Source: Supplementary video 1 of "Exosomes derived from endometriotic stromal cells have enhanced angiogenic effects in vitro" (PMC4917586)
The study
The authors culture primary endometrial stromal cells from women with and without endometriosis, isolate the exosomes (small secreted vesicles) from the culture medium, characterize them, and examine their microRNA content, their uptake by cells and their effects on human umbilical vein endothelial cells.

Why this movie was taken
It is part of the characterization of the exosome preparations by NanoSight nanoparticle tracking. The text links it to the preparation from healthy control subjects. Vesicles were diluted in PBS with 5 mM EDTA and disaggregated through a 29-gauge needle. No cells are filmed and no fluorescent label is mentioned: a laser crosses the sample chamber and particles in the beam scatter light, seen as bright spots on a dark background. Single grayscale panel, long-working-distance microscope, 20× magnification. Frame interval and scale are not given; about half of the file's frames are duplicates.

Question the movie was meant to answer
What particles are present in the suspension, and how do they move and differ in their scattered light?

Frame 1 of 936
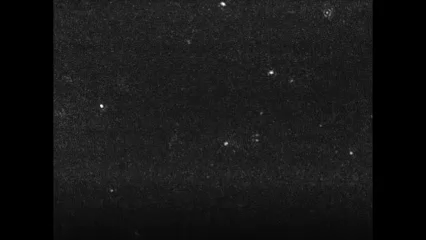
The particles suspended here are, by preparation, exosomes released by endometrial stromal cells from women without endometriosis. In cells generally, exosomes form as inward buds of the endosome membrane and are secreted when the multivesicular body fuses with the plasma membrane, carrying proteins and microRNAs that a recipient such as an endothelial cell can take up. Away from cells, these vesicles have no motor: water molecules jostle them, and smaller ones should diffuse faster, which lets tracking estimate hydrodynamic size. The EDTA, by binding divalent cations, and the shear through the needle should limit clumping.

At the start the suspension is dilute and well dispersed, with roughly ten distinct scatterers far apart and no large clumps. The particles already differ: a few scatter strongly, including the isolated one in the close-up, while others barely rise above background. Because scattering by such small particles climbs steeply with diameter, the bright ones are probably larger vesicles or small aggregates, although orientation, depth and position in the beam may also matter; the ringed particle may be out of focus or simply large, as both give rings in this method [PMC3760643]. Each spot is a diffraction blur, so its width is not the vesicle's size. Scattering alone cannot separate exosomes from protein aggregates or other vesicles [PMC11477862], and one frame cannot yet show motion.

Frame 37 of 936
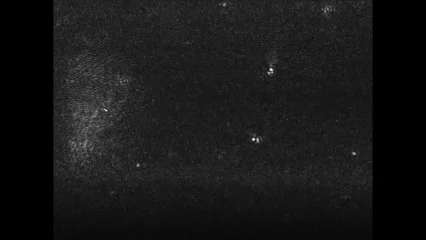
The vesicles are being jostled by water molecules rather than carried by flow: the lasting particles shift by only small steps and in different directions, as Brownian motion predicts. Their near-stationary positions suggest slow diffusers, probably larger vesicles or aggregates, though attachment to the chamber surface is not excluded. The bright particle left of the lower lobed one fades within a few views but then blinks weakly in the same place, so it has not left the beam. A weak scatterer beside the upper lobed particle blinks in place too.

Scattered light changes far more than position. The isolated particle intensifies, then breaks into a streak as a glow covers it, while others dim and recover or take on lobed shapes. Tumbling of irregular particles and interference are the likelier causes: if steps in depth are as small as the sideways ones, they would hardly change the focus from one view to the next. My earlier link between brightness and size is therefore unreliable from one frame.

The broad speckled glow that arises abruptly at the end is probably a large, out-of-focus scatterer or stray light, not vesicles clumping.

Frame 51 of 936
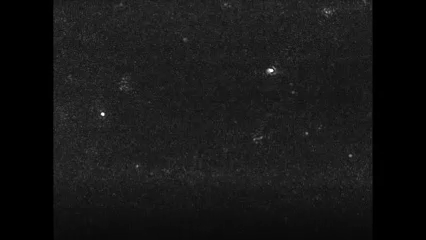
The vesicles keep diffusing in place while their scattering fluctuates around them. The persistent particles shift only slightly and not together, which still favours Brownian jostling over flow. The speckled glow fades, returns brighter from the same side, spreads and vanishes again without displacing the particles within it. It therefore probably comes from a large out-of-focus scatterer or stray light, and not from material joining the vesicles.

The isolated particle, a streak under the first glow, is round again once that glow clears, cannot be picked out when the second glow spreads over it, and is round afterwards. Overlapping coherent light thus explains its streak better than tumbling does. The two lobed particles diverge outside the glow: the upper one condenses from a doublet to a brilliant spot, while the lower doublet fades to a faint smear. Turning of irregular aggregates or changing interference could do this; neither shows fusion or breakup.

Several faint particles flash briefly, but at places where they flashed before, such as the one to the lower right of the upper lobed particle. They are probably weak scatterers that stay and blink, rather than a stream of small vesicles crossing the thin illuminated layer.

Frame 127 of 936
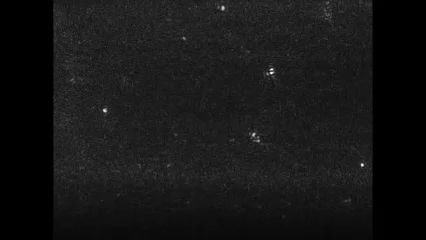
The suspended particles now show unequal mobility. The particle near the right edge steps outward with reversals and ends farthest from where it began. The isolated one wanders out and partly back, while the two lobed particles hardly leave their places. With neighbours behaving so differently, local Brownian motion still fits better than shared flow. The lobed pair are probably large aggregates or stuck to a chamber surface, and the wanderers smaller and free.

A very strong scatterer shows itself late in the interval. Below the isolated particle, where a speckled patch had glimmered earlier, it flares once as a compact, brilliant spot and drops back to a faint patch. It is probably a large or irregular body that sends light our way only at certain orientations; its neighbours do not move with it.

The upper lobed particle dims, then recovers as side-by-side lobes that end up stacked. A cluster turning in place, with light from its parts interfering, could do this; no vesicle separates or joins. Inside a returning glow the isolated particle stays round in one view and merges with fringes in another. Faint particles keep blinking at the same few places, so brief visibility need not mean a small, fast vesicle.

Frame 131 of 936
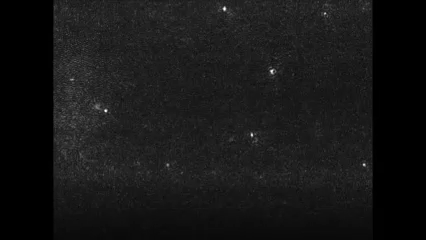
The vesicles and any aggregates among them are still jostled in place, and the main change over this short interval is how each scatters light. The particles near the top and right edges edge outward slightly, the isolated one barely moves, and the lower lobed one shifts the other way, so shared flow remains unlikely.

The upper lobed particle goes from stacked lobes to side-by-side lobes, then to a ring around a bright spot. A turning cluster remains a good explanation, because a small turn changes how light from its parts interferes; a change of depth is less likely in a particle that hardly moves sideways. A speckled patch near the upper right gathers into a compact spot, which could come from turning as well as from movement toward focus.

A faint, blurred scatterer appears beside the isolated particle, probably a neighbour at another depth; contact cannot be inferred. Elsewhere one faint particle is lost and another brightens, the latter at a place where one has blinked before. The glow returns with concentric fringes, then fades, supporting coherent light from something out of focus.

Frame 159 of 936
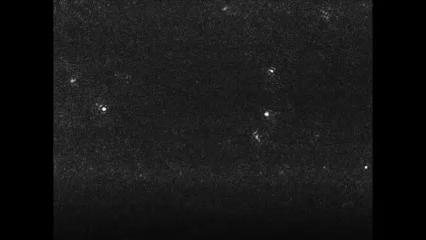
The suspended particles still diffuse locally, and the very strong scatterer below the isolated particle flares again. It shines as a compact, saturated spot ringed by fringes, in one view only, at nearly the place where it flared before. It has therefore stayed there almost unseen between flashes, rather than passing through. A large, irregular body diffuses slowly, and turning could make it glint; its smaller neighbours are not swept along. A diffuse glow occupies the left edge just after the flash and spreads around the isolated particle before it; whether the same body causes it is not shown.

The isolated particle brightens late and gains faint satellite spots, either interference or neighbours at another depth. The upper lobed particle changes from ring to stacked, side-by-side and then oblique lobes without moving away, and the upper-right particle spreads back into speckle, so its gathering into a spot was reversible.

The particle between the lobed pair turns bright in the last view. A weak scatterer has blinked at that place since the start, so this is probably the same particle flaring, not a new arrival or a fragment of either neighbour.

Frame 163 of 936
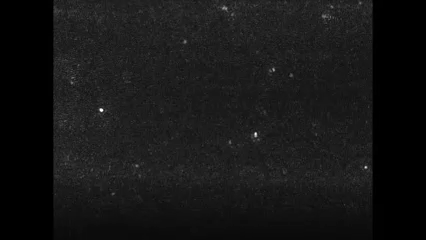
The vesicles keep their places while their scattering rises and falls almost at once. The particle between the lobed pair, brilliant in the last view, is a faint smear in the next. It has blinked at this place since early on, so it has probably stayed and merely scatters weakly again; one bright view says little about size or mobility.

The isolated particle loses its satellite spots and dims to one compact spot, then brightens after a small outward step. Transient interference or passing neighbours would explain this better than a stable cluster. The lower lobed particle condenses into a bright, elongated spot as its upper partner dims, so their scattering again varies independently.

Fainter particles beside each of the lobed pair persist over successive views almost in place, so weak scatterers are not always fast or fleeting. The glow flares at the left edge and disappears without sweeping neighbours along, as before.

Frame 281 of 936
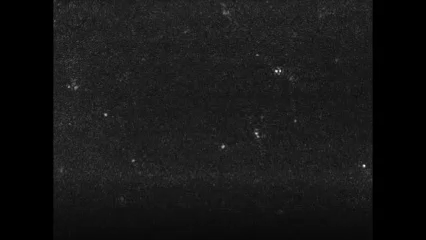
The vesicles keep diffusing independently, and following them for longer shows wandering that earlier views missed. The right-edge particle makes an excursion out to the limit of view and ends close to where it began, as a random walk would. The isolated particle wanders rightward and downward, while the lower lobed one holds its place. The upper lobed particle creeps to the right by a similar distance, so my suggestion that both lobed particles might be stuck now fits only the lower one; the upper is probably mobile.

The scattering changes are faster than this wandering. The upper lobed particle becomes a ringed bright spot, then a crescent, several lobes and finally a doublet; the isolated particle nearly vanishes for a few views and returns in place; the left-edge one alternates between lobes and a brilliant spot. The broad glow is absent from these views, so it is not needed for such changes; turning of irregular particles or interference remains likely. The strong scatterer below the isolated particle shows only as a brief speckled patch now and then, still in the same area.

A blurred neighbour touches the isolated particle's image once and is gone by the next view, so there is no sign of lasting aggregation.

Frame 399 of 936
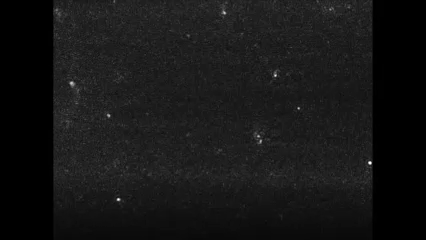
The particles keep diffusing, but their visibility changes much faster than their place. In the dim lower-left region, a faint scatterer turns brilliant, disappears, returns faintly and is bright again at the end, almost where it began. The central particle, left of the lower lobed one, likewise fades from view, reappears brightly at nearly the same spot, then decays to a smear. Each is probably one particle blinking in place, as turning of an uneven particle or interference would produce, rather than a series of new vesicles arriving by chance. Steps in depth as small as the sideways ones would change the focus too slowly.

The right-edge particle reaches the limit of view, is partly cut off, then re-emerges. The upper lobed particle drifts slightly left and downward, reversing its earlier rightward creep, so directed flow remains unlikely. Its lobes become parallel bars, then one compact spot: the bars favour interference, so lobes are not countable vesicles within a cluster. The lower lobed particle shifts slightly downward, weakening the case for attachment, although its changing shape makes its centre uncertain.

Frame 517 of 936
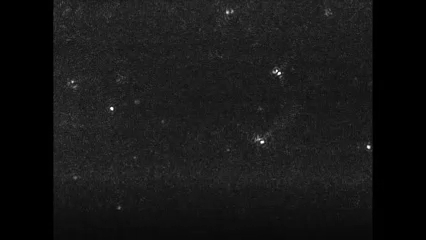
The vesicles and aggregates are still driven by thermal jostling, and their displacements remain unshared: the bright round particle at left ends higher, the one in the dim lower-left region creeps lower, and the lobed pair stay close to their places. The right-edge particle slips out of view, and after several views without it a similar one appears slightly higher. It is probably the same particle wandering back, but the gap leaves identity uncertain.

The very strong scatterer below the left particle is still there. It shows as a speckled patch in several views, then flares late as a saturated spot with a fringed halo and is gone in the next view. It has crept only slightly rightward since its earlier flares, as a large, slowly diffusing body would, and no neighbour is swept along.

Two kinds of scatterer now stand out. The left and right-edge particles stay round as they brighten or wander, whereas the lobed pair, the left-edge particle and, at the end, the top one change pattern. Larger or irregular aggregates could do this, but so could a different depth. The lower lobed particle repeatedly shows parallel bars, again favouring interference. A weak scatterer between the lobed pair keeps flickering near one place.

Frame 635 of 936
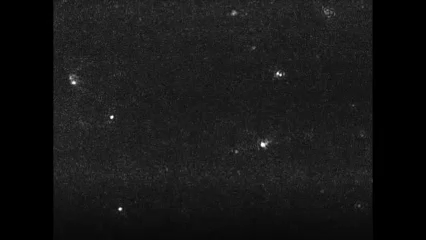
The vesicles continue their independent random walks, and the right-edge particle now shows a gradual loss that depth could explain. It dims stepwise while still inside the view, then vanishes; a weak scatterer later appears slightly inward and higher and stays, probably the same particle, though the gap leaves its identity open. The round left particle shifts downward, undoing its earlier rise, while the left-edge particle ends slightly higher. Several others creep rightward by unequal amounts, so weak drift cannot be excluded, but thermal jostling still explains the differences better.

The strong scatterer below the left particle flares again near the start of the interval and later leaves only brief speckle, still in the same area. The dim lower-left particle brightens, fades from view, reappears and is bright again almost where it began, consistent with one particle blinking rather than replacement. The upper lobed particle becomes a hollow ring, then a faint smear, then a doublet; its lower partner also fades and recovers. Neither visibly loses or gains a vesicle.

Between the top and upper lobed particles, a newly visible weak scatterer lingers near one place, supporting the view that faint particles need not be fast or fleeting.

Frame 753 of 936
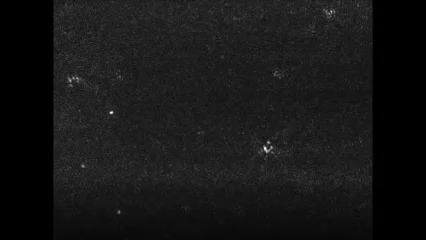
The vesicles and any aggregates still diffuse independently. The round left particle steps outward and returns while creeping upward, the dim lower-left one ends slightly lower, and the lower lobed one shifts slightly right and downward. No common flow fits these mixed directions. The strong scatterer below the left particle gives another single-view flare, almost where it last flared, so it remains resident in the field.

The lower lobed particle fades to a smear, then scatters as a curled ring, a cluster of spots, a crescent and finally a V, almost in place. Such rapid rearrangement, with no fragment leaving, favours interference among the parts of a turning aggregate. The left-edge particle nearly vanishes, condenses into one bright spot, then spreads into lobes, so "round" and "lobed" are not fixed kinds, as I implied earlier; only the left particle stays reliably round.

Two weak scatterers below the left particle linger near their places, fading and reappearing. Their weakness may reflect orientation or beam position rather than small size. In nanoparticle tracking generally, only particles that scatter above a detection threshold are counted [PMC3760643], so dark fluid here need not be empty.

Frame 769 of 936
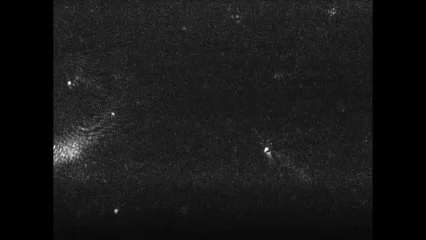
The very strong scatterer resident among the diffusing vesicles flares again. It shines with a broad halo below the left particle in one view and is gone in the next. Later a faint speckled patch lies almost at the same spot, and earlier flares lay close by, so the body has not crossed the field; it probably glints when an irregular surface turns to a certain angle. The glow then builds at lower left and strengthens higher up with curved fringes; whether the same body causes it is unclear.

The smaller particles are not carried along. The left one shifts slightly right and down, while the dim lower-left one vanishes, returns and ends slightly left and higher. The left particle weakens and becomes elongated before the bright glow arrives, then is compact among the fringes, so I was wrong to call it reliably round.

The lower lobed particle condenses from a V to a compact spot. Its faint tails change direction between views, probably scattered light rather than material being shed.

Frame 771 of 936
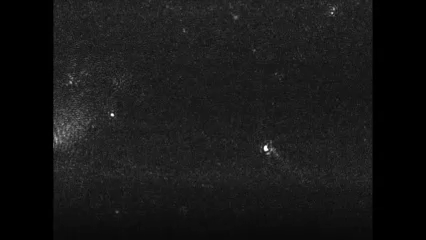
The vesicles and any aggregates barely move over this very short step, but each scatters light differently, so brightness is again changing faster than position. The left particle turns brighter and rounder as the fringes around it disappear. The left-edge one fades from a compact spot to weak speckle, and the dim lower-left one weakens almost in place. These opposite changes argue against a change in overall illumination. They fit turning of uneven particles or local interference better than depth, since a move out of focus would need a far larger step than any seen sideways.

The lower lobed particle brightens, shifts very slightly up and left, and gains a partial ring while its tail weakens. This supports scattered light rather than shed material. The top particle's lobes merge into one blurred spot.

The glow weakens and its brightest part lies higher along the left edge, without carrying the nearby particles with it. A weak scatterer becomes visible between the top and upper lobed particles, where one lingered earlier, and is probably the same one.

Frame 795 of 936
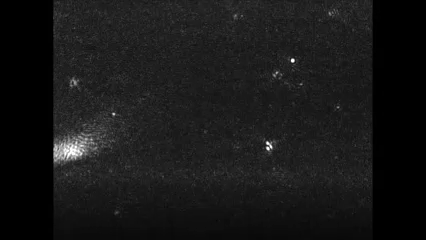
The vesicles and any aggregates keep jostling almost in place, while a weak scatterer beside the upper lobed particle becomes brilliant. It shows faintly, is lost, flares as a round spot, dims for a view and flares again at the end. A weak particle has blinked beside the upper lobed one since the start, creeping slowly upward, so this is probably the same resident and not a newcomer, although the dark gaps leave identity open. The upper lobed particle remains, now as several lobes, so there is no sign that it shed the bright one.

The left particle stays bright after the glow clears, fades to a smear while the glow is absent, and sharpens again as the glow returns strongly. The glow is therefore not needed for its dimming, and turning or local interference fits better.

The lower lobed particle creeps slightly right and upward. Its tail points lower right, upper right, down and then upper left before disappearing; such rapid redirection again favours scattered light over shed material, as from an irregular aggregate that is turning. The dim lower-left particle flares and fades without leaving its place.

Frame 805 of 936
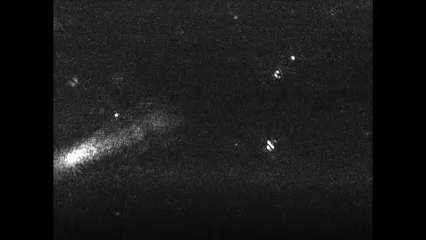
The vesicles and any aggregates still jostle almost in place, moving in and out of strong scattering without being lost. The bright particle beside the upper lobed one fades to a faint spot, is barely detectable, then turns brilliant again slightly higher than before. It is probably one resident particle that blinks while it diffuses, which supports that reading of its sudden brightening. The dim lower-left particle likewise flares once and fades.

The left particle stays compact, becomes a faint arc, then is bright again slightly right and down, while the glow is strong throughout; again the glow does not set its brightness. Now sustained and stretched into a slanting band from the left edge, the glow fits stray light or a scatterer outside the view better than a body crossing among the vesicles.

The upper lobed particle condenses, then splits into a ringed doublet, and its lower partner becomes parallel bars, favouring interference again. A weak scatterer left of the lower one lingers in place.

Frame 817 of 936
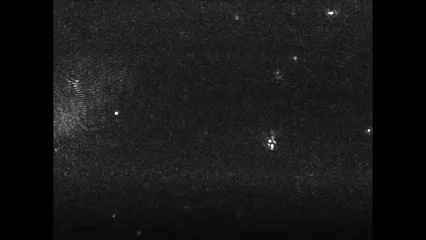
The vesicles and any aggregates still jostle locally, but some now move gradually into strong scattering instead of flaring. The right-edge scatterer brightens over successive views into a compact, ringed spot, which movement in depth toward focus could explain; a weak one has blinked near there for some time and is probably the same. The upper-right particle, which has kept its place throughout, passes from speckle through bars and a patch before condensing into a bright, elongated spot. Since it hardly moves sideways, turning of an irregular aggregate is the likelier cause there.

Others go the opposite way. The particle beside the upper lobed one fades to near invisibility, then partly recovers slightly to the right, while the upper lobed particle passes through bars and a ring before ending as faint speckle. The lower one becomes a cluster of spots with no visible fragment leaving.

The left particle disappears twice and returns each time, ending slightly higher. It is bright both with and without the glow and vanishes twice while the glow is present, so its visibility does not follow the glow. A brief loss therefore does not mean a vesicle has left for good, which complicates tracking and counting.

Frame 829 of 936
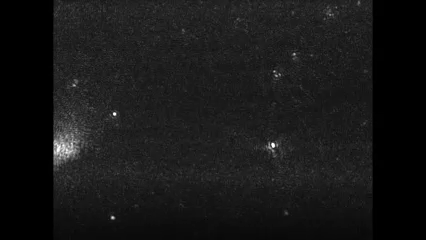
The two particles that had come into strong scattering leave it again, each on its own course. The upper-right one broadens into rings and collapses to speckle within two views, recovers only partly, and ends as speckle, without shifting its place; an irregular aggregate that turns would do this. The right-edge one dims while edging inward and is nearly undetectable by the end, which a slow excursion in depth could also explain. Their different courses fit independent Brownian motion better than a change in illumination.

The particle beside the upper lobed one brightens, weakens, flares with a ring, almost vanishes and returns as a faint doublet slightly higher. A doublet following a single round spot need not mean a second vesicle has joined. The left particle disappears for one view and returns slightly to the left, again showing that loss can be brief.

The lower lobed particle passes from a cluster to bars in a sideways smear, then one bright spot, without visibly shedding anything. The left-edge particle's comb of stripes becomes separate spots as the glow around it thins, supporting coherent interference. The glow later flares lower down without carrying the neighbours along.

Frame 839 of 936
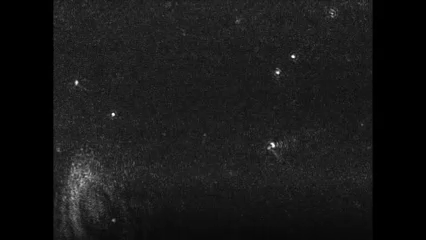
The vesicles and any aggregates keep diffusing in place, and several end as compact scatterers by separate routes. The left-edge particle goes from a doublet through speckle to one bright spot. The particle beside the upper lobed one dims, flares, fades and flares again, now as one round spot, so its earlier doublet was not a lasting pair. The left particle also dims to a smear and recovers, while the dim lower-left one almost disappears and returns only weakly. Such unmatched timing fits turning of individual particles or interference better than changing illumination.

The glow moves inward from the left edge, becomes an arc, and then forms nested rings centred inside the view before opening into an arc again. This shifts me back from stray light or a source outside the view toward a large, out-of-focus scatterer, though the source remains unseen. Nearby particles are not swept along.

Compact spots to the left of the lower lobed particle and below right of the upper one each show in a single view. Weak scatterers have blinked near both places before, so these are probably the same residents rather than small, fast vesicles passing.

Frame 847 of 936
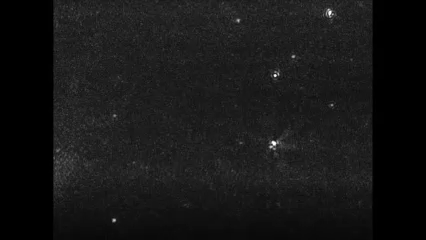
The vesicles and any aggregates keep jostling locally and enter or leave strong scattering independently. The upper-right particle gathers from speckle into a bright, ringed spot over successive views, repeating the earlier condensation that reversed, and the top one sharpens late. Meanwhile the left-edge particle spreads into speckle, partly recovers and is lost, and the particle beside the upper lobed one almost vanishes before returning weakly in place.

The left particle is still bright under the weakened glow, then dims abruptly; the dim lower-left one nearly disappears and ends bright. These opposite courses, with almost no movement, again fit turning or local interference.

The upper lobed particle shifts slightly left and downward, while the lower one becomes a cluster of spots with redirected tails but sheds no visible fragment. To its upper right, a barely detectable scatterer becomes distinct almost in place.

The glow's nested rings give way to an edge patch, return faintly near the same place, then fade to a faint patch at the edge; I leaned too readily toward a large scatterer, and its source remains unresolved.

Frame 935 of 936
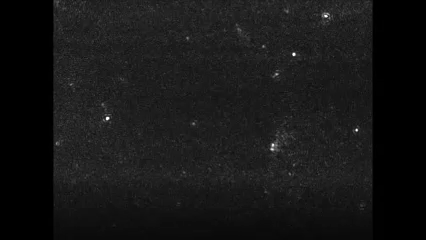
The vesicles and any aggregates still diffuse with unequal mobility to the end of the movie. The left particle brightens and works its way outward, with small reversals up and down. The one at the right edge brightens, steps inward, wavers and persists. The particle beside the upper lobed one wanders right and back, while the lobed pair stay near their places. In the last step several particles shift leftward by unequal amounts, so weak drift is possible, but it cannot explain the whole interval.

The particle beside the upper lobed one disappears, returns weakly and then becomes brilliant, and the dim lower-left particle creeps lower as it flares and nearly vanishes. Close to the end the strong scatterer below the left particle flares once more, near the site of its earlier flares, so it has stayed in the field. The lobed pair keep rearranging their lobes with the broad glow mostly absent, and neither shows lasting fusion or breakup. Turning aggregates or interference remain likely.

A scatterer appearing left of the top particle fades but lingers almost in place, whereas the one to the upper right of the lower lobed particle is lost by the next view. Brightness thus gives no secure vesicle size, and scattering alone cannot confirm that these are exosomes [PMC11477862].

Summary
The suspension should contain exosomes that endometrial stromal cells released from multivesicular bodies. Once isolated, they have no motor, so water molecules drive their movement. About ten scatterers are distinct at any moment, but weak ones keep blinking at the same places, so about twenty persistent particles can be told apart. No lasting fusion, breakup or clumping is seen.

Mobility is unequal and shows no common direction. The dim lower-left particle ends lower and the one beside the upper lobed particle higher, and the average step does not differ from zero. The patterned scatterers (the lobed pair, the top, left-edge and upper-right ones) diffuse about two to eight times more slowly than the compact ones. They still move: the lower lobed particle creeps right and downward, mostly after frame 400, so it is not firmly attached.

Scattering changes faster than position. The left particle often changes brightness more than twofold between frames while moving about a quarter of its blur width, and neighbours change out of step. Depth changes should be as small as the sideways ones, so turning or interference fits better. The weak particle that brightened near frame 795 had probably blinked there since the start. One very strong scatterer stays below the left particle and flashes in frames 119, 137, 493, 657, 757 and 931. A broad glow comes in two episodes, frames 35–161 and 765–847, apart from a faint return at 907; its source remains unresolved.

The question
The movie answers this in part. It shows independent Brownian motion with real differences in mobility, and two broad kinds of scatterer: compact, faster particles and patterned, slower ones. Frame 805 holds compact, ringed, barred and nearly invisible particles together. Brightness in any one frame gives no secure size; mobility is the better guide.

It does not identify the particles. In scattering mode, exosomes, protein aggregates and contaminants cannot be told apart [PMC11477862]. Without scale, frame interval or a buffer-only movie, I cannot calculate size or concentration, or compare healthy with endometriosis samples. The dilution leaves few particles in view; one protocol advises about 20–60 [PMC3760643].

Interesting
First, the particles that form lobes, rings or bars are also the slow ones. This link is measured, and I am fairly confident that they are larger bodies; that they are clusters of vesicles is a guess. Cryo-electron microscopy of the same preparation, with single and clustered beads filmed alike, would test it.

Second, many particles blink in place. Uneven shape and turning would explain this, as would interference with stray laser light. Spherical beads filmed in the same chamber, and polarized detection, would separate these. If vesicles blink, tracking would break their paths into short pieces and could miscount them.

Third, one very strong scatterer remains in the field throughout, despite the EDTA and needle treatment. Its repeated flashes at nearly one place suggest a large, irregular, turning body, perhaps an aggregate or debris. If such bodies carry cargo they would bias a microRNA or uptake assay. Buffer-only controls, filtration, and detergent treatment with and without protease would help, alongside staining for membrane and CD63.

